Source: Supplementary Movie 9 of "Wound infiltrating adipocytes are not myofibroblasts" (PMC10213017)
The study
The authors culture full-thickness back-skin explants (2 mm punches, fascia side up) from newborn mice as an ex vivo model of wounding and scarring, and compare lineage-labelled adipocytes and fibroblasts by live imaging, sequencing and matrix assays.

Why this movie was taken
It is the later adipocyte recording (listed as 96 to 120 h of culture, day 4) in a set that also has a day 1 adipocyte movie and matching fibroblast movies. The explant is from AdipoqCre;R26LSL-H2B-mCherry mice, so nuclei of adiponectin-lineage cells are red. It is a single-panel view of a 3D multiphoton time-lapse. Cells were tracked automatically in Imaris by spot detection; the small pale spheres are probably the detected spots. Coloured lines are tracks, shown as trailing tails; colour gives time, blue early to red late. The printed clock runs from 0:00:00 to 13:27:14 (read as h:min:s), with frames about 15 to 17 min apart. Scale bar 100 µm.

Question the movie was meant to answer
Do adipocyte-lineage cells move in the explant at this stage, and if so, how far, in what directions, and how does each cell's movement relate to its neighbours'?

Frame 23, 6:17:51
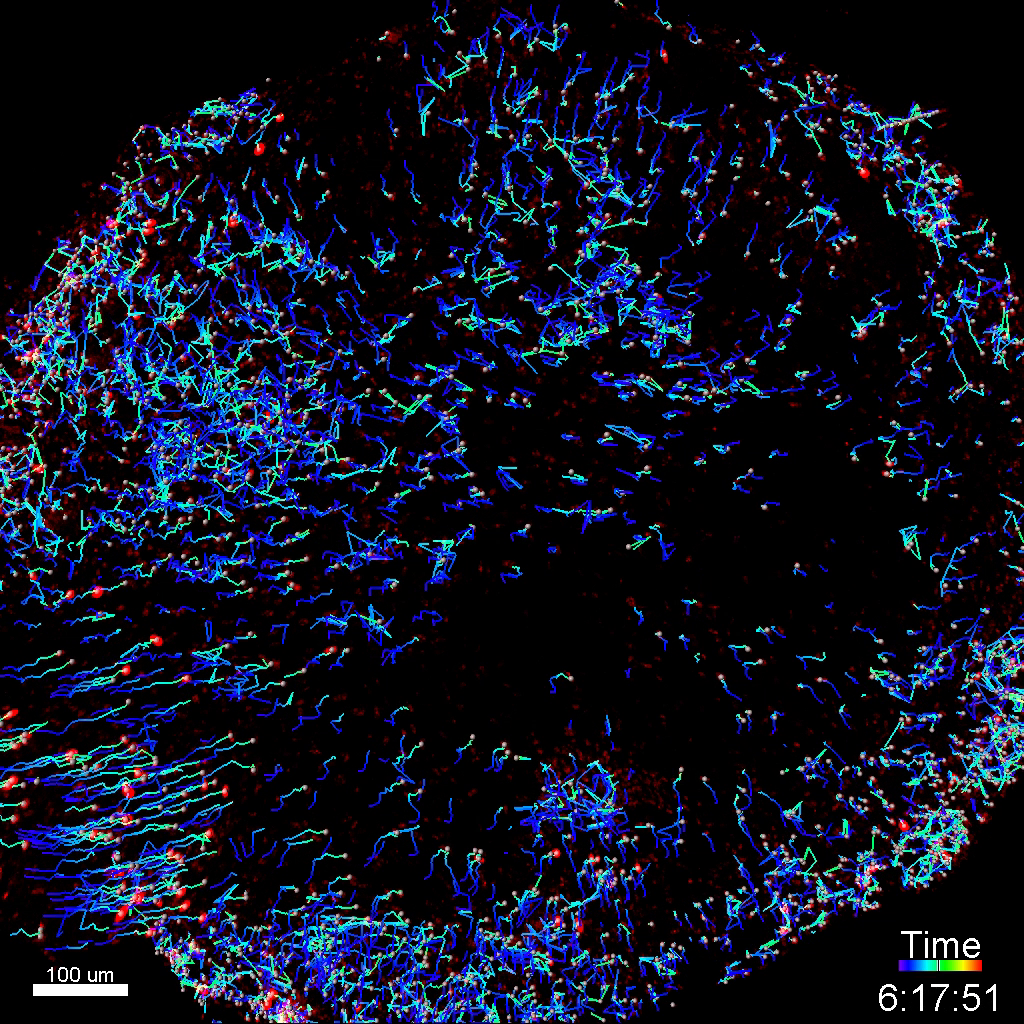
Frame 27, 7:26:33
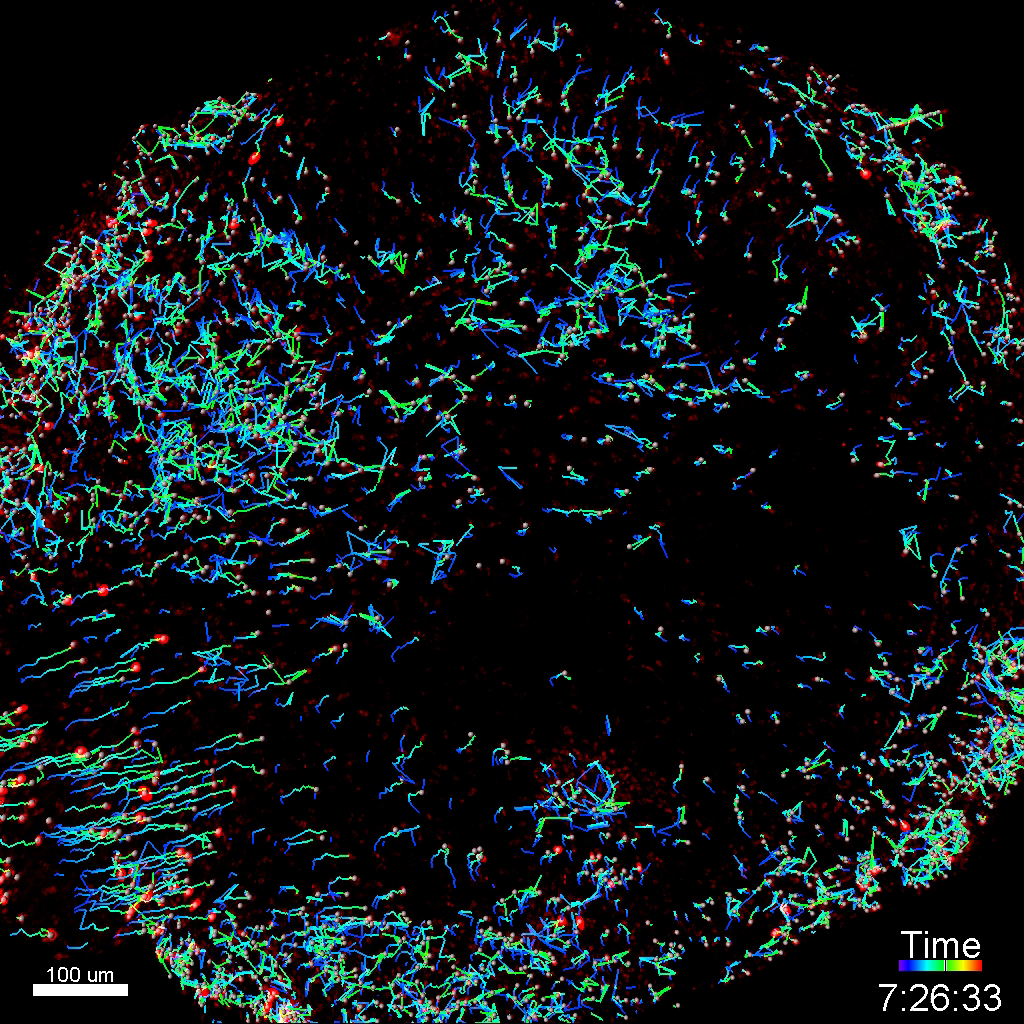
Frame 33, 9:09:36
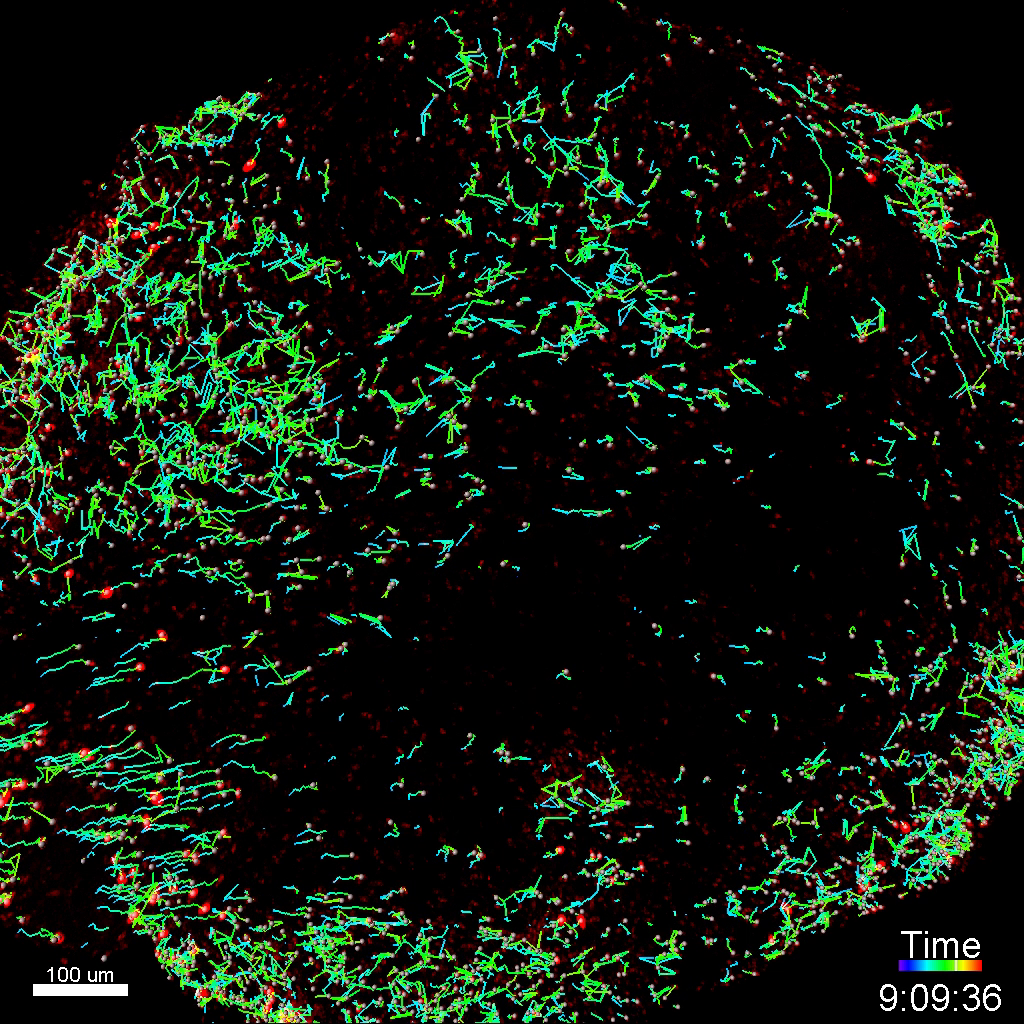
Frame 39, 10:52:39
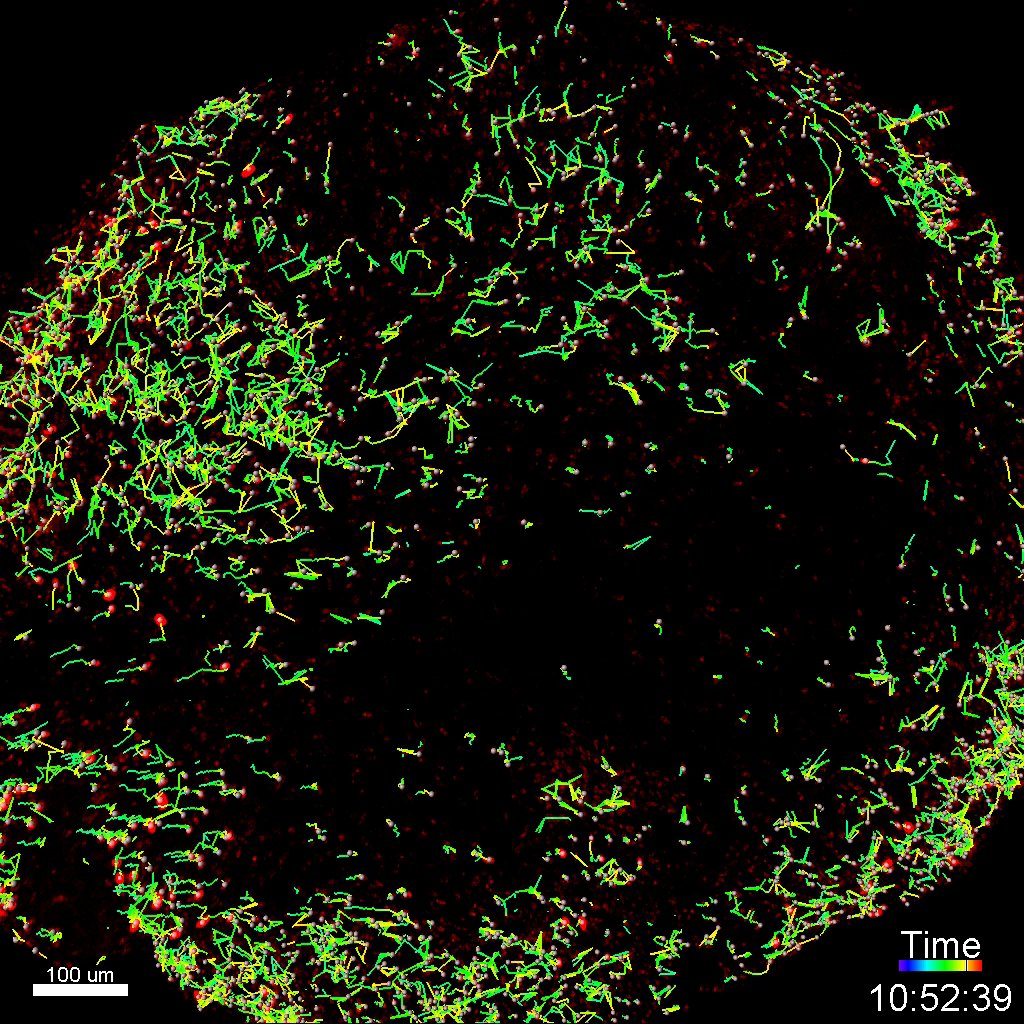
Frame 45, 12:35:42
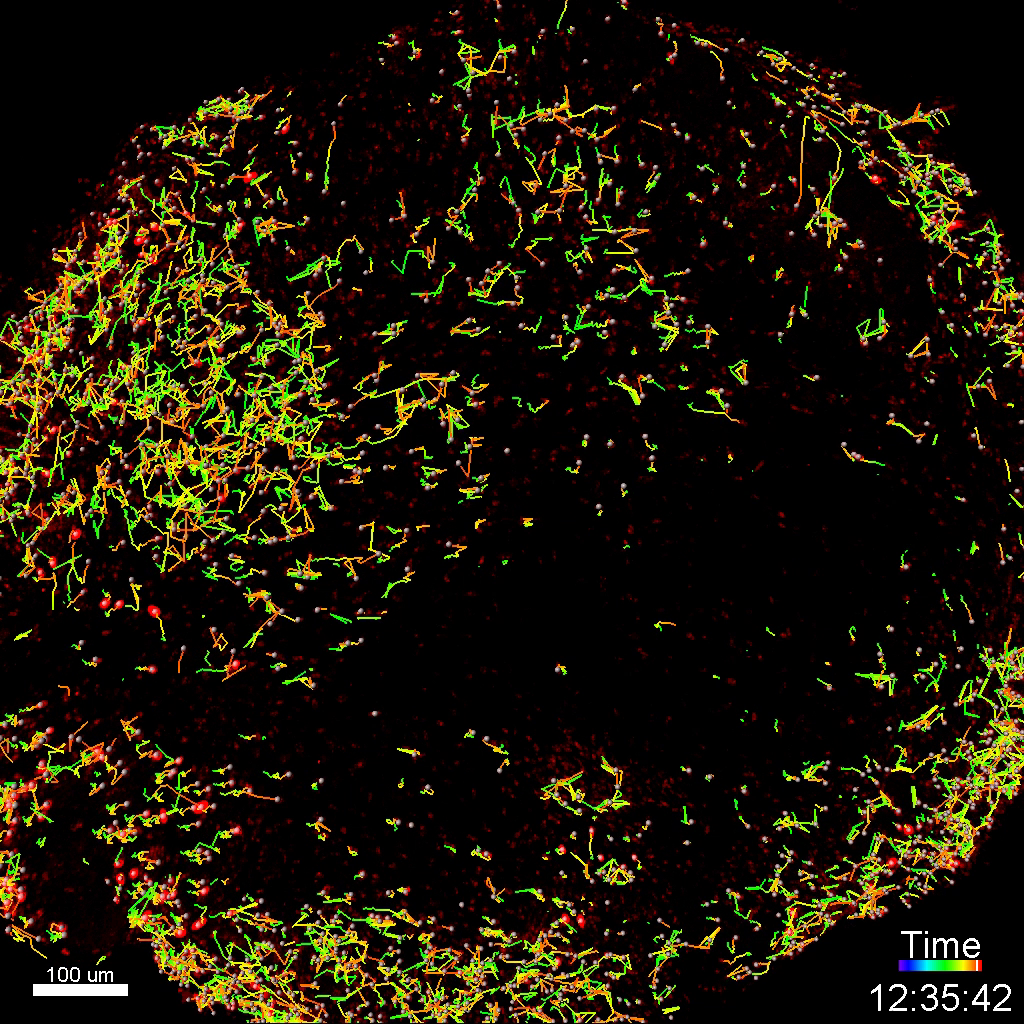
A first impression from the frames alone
Adiponectin-lineage cells leave one small group in turn and travel tens of micrometres through nearly still tissue. A first nucleus leaves after about 5:26 and covers nearly 100 µm in about four hours on a smooth curve. A second starts by 8:52, a third after 9:44, and a dim fourth later runs about 75 µm on a nearly straight line. Nuclei beside the route shift only a few micrometres, so matrix transport does not explain these paths. Adipocytes are normally held in place by lipid and a basement-membrane-like coat, so directed, staggered exits from one site are unexpected. A shared fibre or vessel, a local attractant, or a loosened niche could explain a common origin and heading; these guides are guesses because only nuclei are labelled.

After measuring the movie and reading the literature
One fat-lineage cell clearly travels far alone
In a cultured skin explant, one fat-lineage nucleus clearly travels about 125 µm in under six hours past neighbours that mostly shift about 8 µm, but of the four cells said to leave one group in turn only two are seen doing so, and the paper already reports that such cells migrate individually.

The tests that would settle cause could not be run: the film is a projection with only nuclei labelled, so depth, a fibre or vessel guide, lipid and immune identity are all untested. The test for repeated use of a route came out negative in the other adipocyte recording. A check that each named traveller is a real nucleus came out against one of the four.

What is seen: one nucleus, T1, leaves the inner edge of the upper-right margin in frame 19 and covers 126 µm net in 5.7 h, almost straight, at about 23 µm/h. With the drawn spheres and lines masked, red signal accompanies it throughout. Over the same 4 h, when it covered 99 µm, 17 linked neighbours moved a median 8 µm, with one at 39 µm. Early in the film the whole field flows inward, but that has largely faded by then. Bulk transport and false linking are therefore unlikely for this cell, though sliding between depths is possible.

The other three do not support a series of exits. T2 begins 35-45 µm away from the group and has no red peak in any of its 8 frames, so it may be a false spot or a very dim nucleus. T3 does leave the same edge, but moves only about 47 µm and parks; its fastest linked neighbours moved 44 µm. T4 is backed by red in 6 of 10 frames, and not at its departure. So 1 of 4 is a clear long traveller and 2 of 4 are verified exits. The "group" is the edge of a crowded margin.

T1 and T3 share part of a projected route about 4 h apart. Randomised tests in this movie can look significant, but they use cells chosen for closeness and count T2. Shared starting points are not significant. In Movie 7 one pair appears to merge onto a line, yet overall reuse is no more than chance. Cells leaving tumour spheroids also overlap occasionally without following one another (PMC8956187).

The source paper already says that these cells leave their deposits, travel up to 380 µm, and move individually and without coordination on day 4; Fig. 3b plots this movie, and Fig. 2 shows the elongated migratory shapes. Movie 7 holds more long straight runs, and the fibroblast movies contain them too. What remains new is a possible two-cell shared route, which is weak. The decisive step is to re-track T1 and T3 in the raw stack with collagen signal.

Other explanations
1. Shared guide (fibre, vessel) used in turn. For: T1 and T3 run within 8 µm over half of T3's path, about 4 h apart. A largest-set test over 29 tracks gave p=0.005 at 10 µm and 0.050 at 15 µm, but it includes T2, which has no red support, and the other tracks were selected automatically while these four were picked by eye. Against: only two verified cells, 2D projection, much of T3's overlap is where it parks, no guide visible, no excess in Movie 7. About 8%.
2. Tracking artefact: rejected for T1; likely or not excluded for T2; true for T3's last segment; open for early T4.
3. Tissue transport: strong in the first 3-4 h; unlikely for T1 after f20. Sliding between depths is not excluded. About 5%.
4. Not an adipocyte: other Cre-expressing motile cell, or phagocyte carrying mCherry. The source says explants lack immune cells; PMC7648088 reports leucocytes and macrophages in the same explant type. About 10%, untestable here.
5. Attractant or loosened niche: no data.

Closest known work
Nearest: PMC10213017 (opened), the source: same movie, individual migration of the lineage away from deposits. Left as new: only a possible two-cell shared route, which is weak.
PMC6113741 (opened in passages): Drosophila fat body cells migrate persistently to wounds; different organism and swimming mode.
PMC7648088 (opened in passages): same explant type; fibroblasts swarm collectively, unlike these cells.
PMC8956187 (opened in passages): tumour cells leave spheroids at different times; paths only occasionally overlap and later cells are not more persistent. Same outcome as here, different cells and gel.
PMC10920283 (review, opened in passages): says lipid-depleted dermal adipocytes become fibroblast-like and migrate.
PMC3367809 (abstract only): chain-migration model.

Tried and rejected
Drift or false link as the cause of T1: rejected.
T2 as a second traveller: withdrawn, 0/8 red support.
Shared-start test: Movie 7 p=0.46 and 0.21; Movie 9 p=0.18 and 0.066.
Delayed route reuse: Movie 7 p=0.70, 0.28, 0.22; Movie 9 automatic tracks p=0.12, 0.06, 0.025; hand-traced four p<0.005, 0.005, 0.015, invalid as evidence because they were picked for proximity and include T2. Largest-set version p=0.005 and 0.050 with the same flaw.
An automatic 79 µm track beside T1 had no red and was discarded. Automatic long-run counts are upper limits. First script failed on import.
Could not be run: depth, collagen or vessel guide, lipid or immune markers.

